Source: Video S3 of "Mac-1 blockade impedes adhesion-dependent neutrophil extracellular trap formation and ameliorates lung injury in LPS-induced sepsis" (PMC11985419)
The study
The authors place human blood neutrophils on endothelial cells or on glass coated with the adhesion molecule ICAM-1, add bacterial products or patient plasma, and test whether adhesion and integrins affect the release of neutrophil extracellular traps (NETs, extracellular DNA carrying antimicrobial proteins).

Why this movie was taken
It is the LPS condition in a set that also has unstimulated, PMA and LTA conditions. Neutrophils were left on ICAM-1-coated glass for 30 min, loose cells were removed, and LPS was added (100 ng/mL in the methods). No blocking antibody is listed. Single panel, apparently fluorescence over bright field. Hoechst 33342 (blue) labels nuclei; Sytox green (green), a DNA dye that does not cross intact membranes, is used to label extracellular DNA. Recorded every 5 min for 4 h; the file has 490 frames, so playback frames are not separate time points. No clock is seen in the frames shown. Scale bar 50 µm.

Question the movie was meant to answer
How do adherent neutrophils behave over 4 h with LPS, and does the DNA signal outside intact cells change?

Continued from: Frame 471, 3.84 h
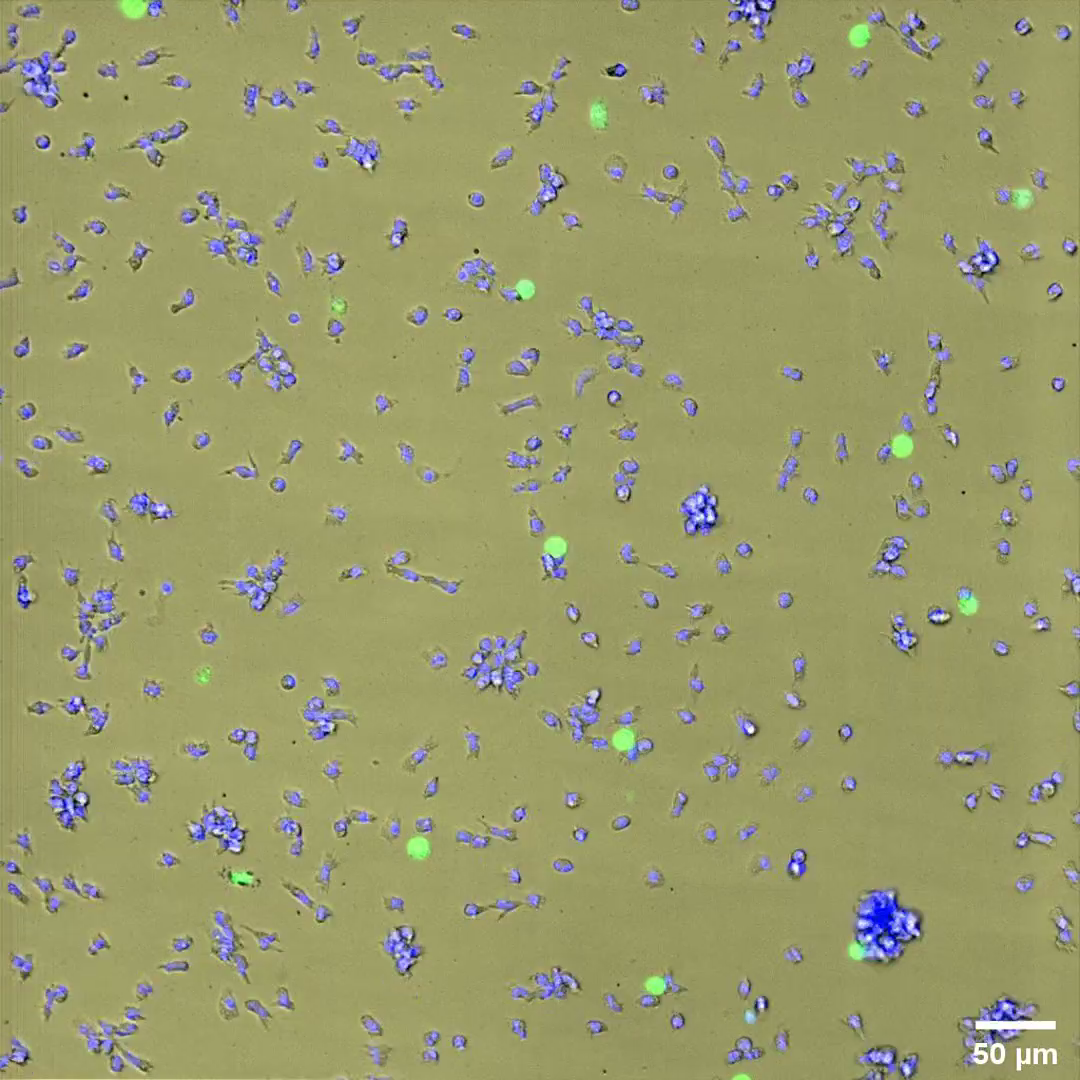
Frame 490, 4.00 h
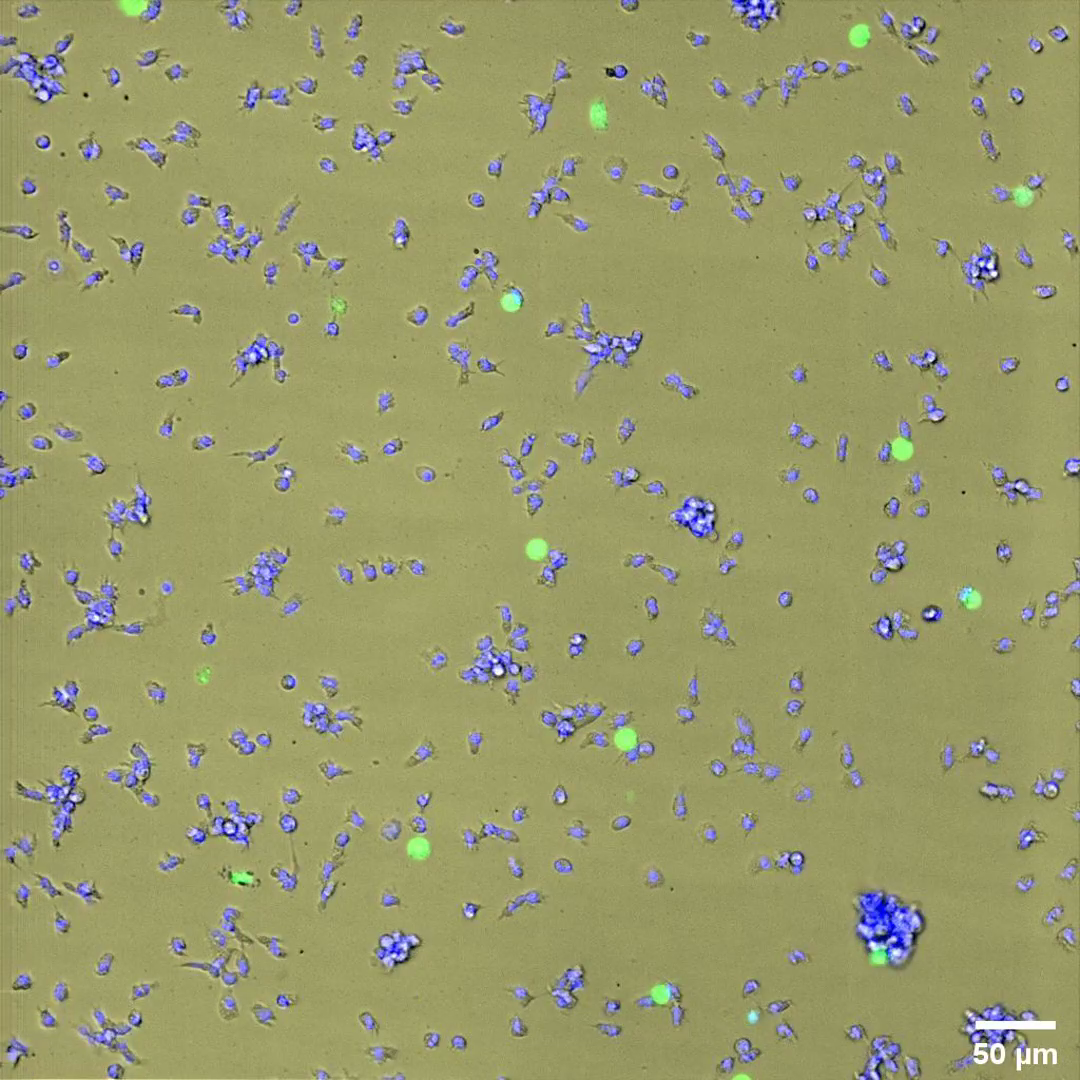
The neutrophils end the recording mostly alive, adherent and still regrouping, with no DNA spread beyond the dead cells. The group above and right of centre drew a stretched neighbour into a branched knot, a rosette in the upper left half tightened, and the clump near the left edge opened, so contraction and crawling still compete after 4 h. The large aggregate kept its size while its dead member shifted about 15 µm along the rim and became partly covered, again fitting transport by neighbours. The central dead body moved about 11 µm.

The small body flagged near the bottom has brightened and is now clearly permeable, its nucleus still compact. Seventeen bodies among several hundred cells are Sytox-positive, about five of them from the start. The older ones are now smooth discs 10–15 µm wide with faint Hoechst, far wider than the compact nuclei they began as, so their DNA has unpacked but stays within a cell-sized remnant; the granular ones stay smaller.

In this field, LPS with ICAM-1 adhesion therefore accompanies sustained motility and clustering, with sparse death and contained chromatin swelling but no strands or clouds. Cells whose chromatin spread before dye entered are the best candidates for NETosis; the movie alone cannot show which behaviours depend on LPS.

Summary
Neutrophils crawl on ICAM-1 by forming and releasing β2-integrin bonds, while actomyosin tension and cell–cell adhesion gather them into groups. LPS is known to prime them through TLR4. Here, most cells start at 0.00 h single or loosely chained, with intact membranes. By 0.16 h they are clearly crawling and one dense aggregate has formed. Its footprint grows from about 440 to 1,550 µm² by 1.46 h, then turns and reshapes, reaching about 1,700–1,850 µm² in the last hour. Other groups contract and reopen, often within ten minutes, yet clusters accumulate: the share of Hoechst area in large clusters rises from about 0.11 at 0.00 and 1.00 h to 0.37 at 4.00 h.

Single cells become Sytox-positive at scattered sites from about 0.75 h, one of them at the large aggregate's rim at 2.78–2.94 h. Their DNA then stays within cell-sized remnants, mostly as smooth discs.

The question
The movie answers partly. Adherent neutrophils stay largely viable, motile and increasingly clustered through 4 h. Sytox-positive bodies rise from about five weak ones at 0.00 h to ten at 2.29 h and 17 at 4.00 h (two cut by the field edge), among several hundred cells. I see no strands or spreading clouds. The paper's other movies give scale: about 3 of 235 objects are positive at 4 h without stimulation, 6 of 155 with LPS plus Mac-1 antibody, and 45 of 65 with PMA, where hazy, granular DNA about 24 µm wide (median) surrounds cells. LPS death is therefore sparse, and only slightly above unstimulated once the initial bodies are set aside. Published live imaging disagrees: one study saw no NETosis with LPS (PMC5423591), another saw chromatin swelling at a far higher dose (PMC6138659). One field per condition at different densities cannot assign the deaths to LPS or Mac-1, and faint or washed-away strands could be missed.

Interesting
1. Cells die by at least two orders of events. In some, chromatin spreads before Sytox enters: the flat cell near the top goes from 6 to 10 µm between 3.25 and 3.33 h and turns positive around 3.4–3.5 h, as PMA cells do before release. In others, dye enters around a compact nucleus, which swells later (left of centre in the lower half, about 6 to 13 µm between 1.15 and 3.11 h). Two cells stay granular. This could mean contained NETosis, necrosis with passive swelling, and late apoptosis. Confidence is high for the orders, because Hoechst and the bright-field rim widen too, and low for the mechanisms. Test: single-cell imaging with citrullinated histone H3, elastase, lamin B1 and caspase-3 markers, with and without PAD4 inhibition.

2. Clusters accumulate although individual contacts often reverse. In the unstimulated movie cells also crawl, but large clusters stay near 0.01 of Hoechst area; with LPS plus Mac-1 antibody they reach 0.09. LPS and Mac-1 may promote sticking or local signalling, as in swarming, but this field holds about twice as many cells as the unstimulated one and three times as many as the antibody one. Confidence is high for the net change, low for the cause. Test: matched densities with LTB4-receptor or Mac-1 blockade, with and without LPS.

3. Living neutrophils apparently move dead bodies 10–20 µm without clearly engulfing them. This may be incidental towing or failed clearance. Confidence is moderate. Test: fast 3D imaging with inert beads of similar size and phosphatidylserine masking.

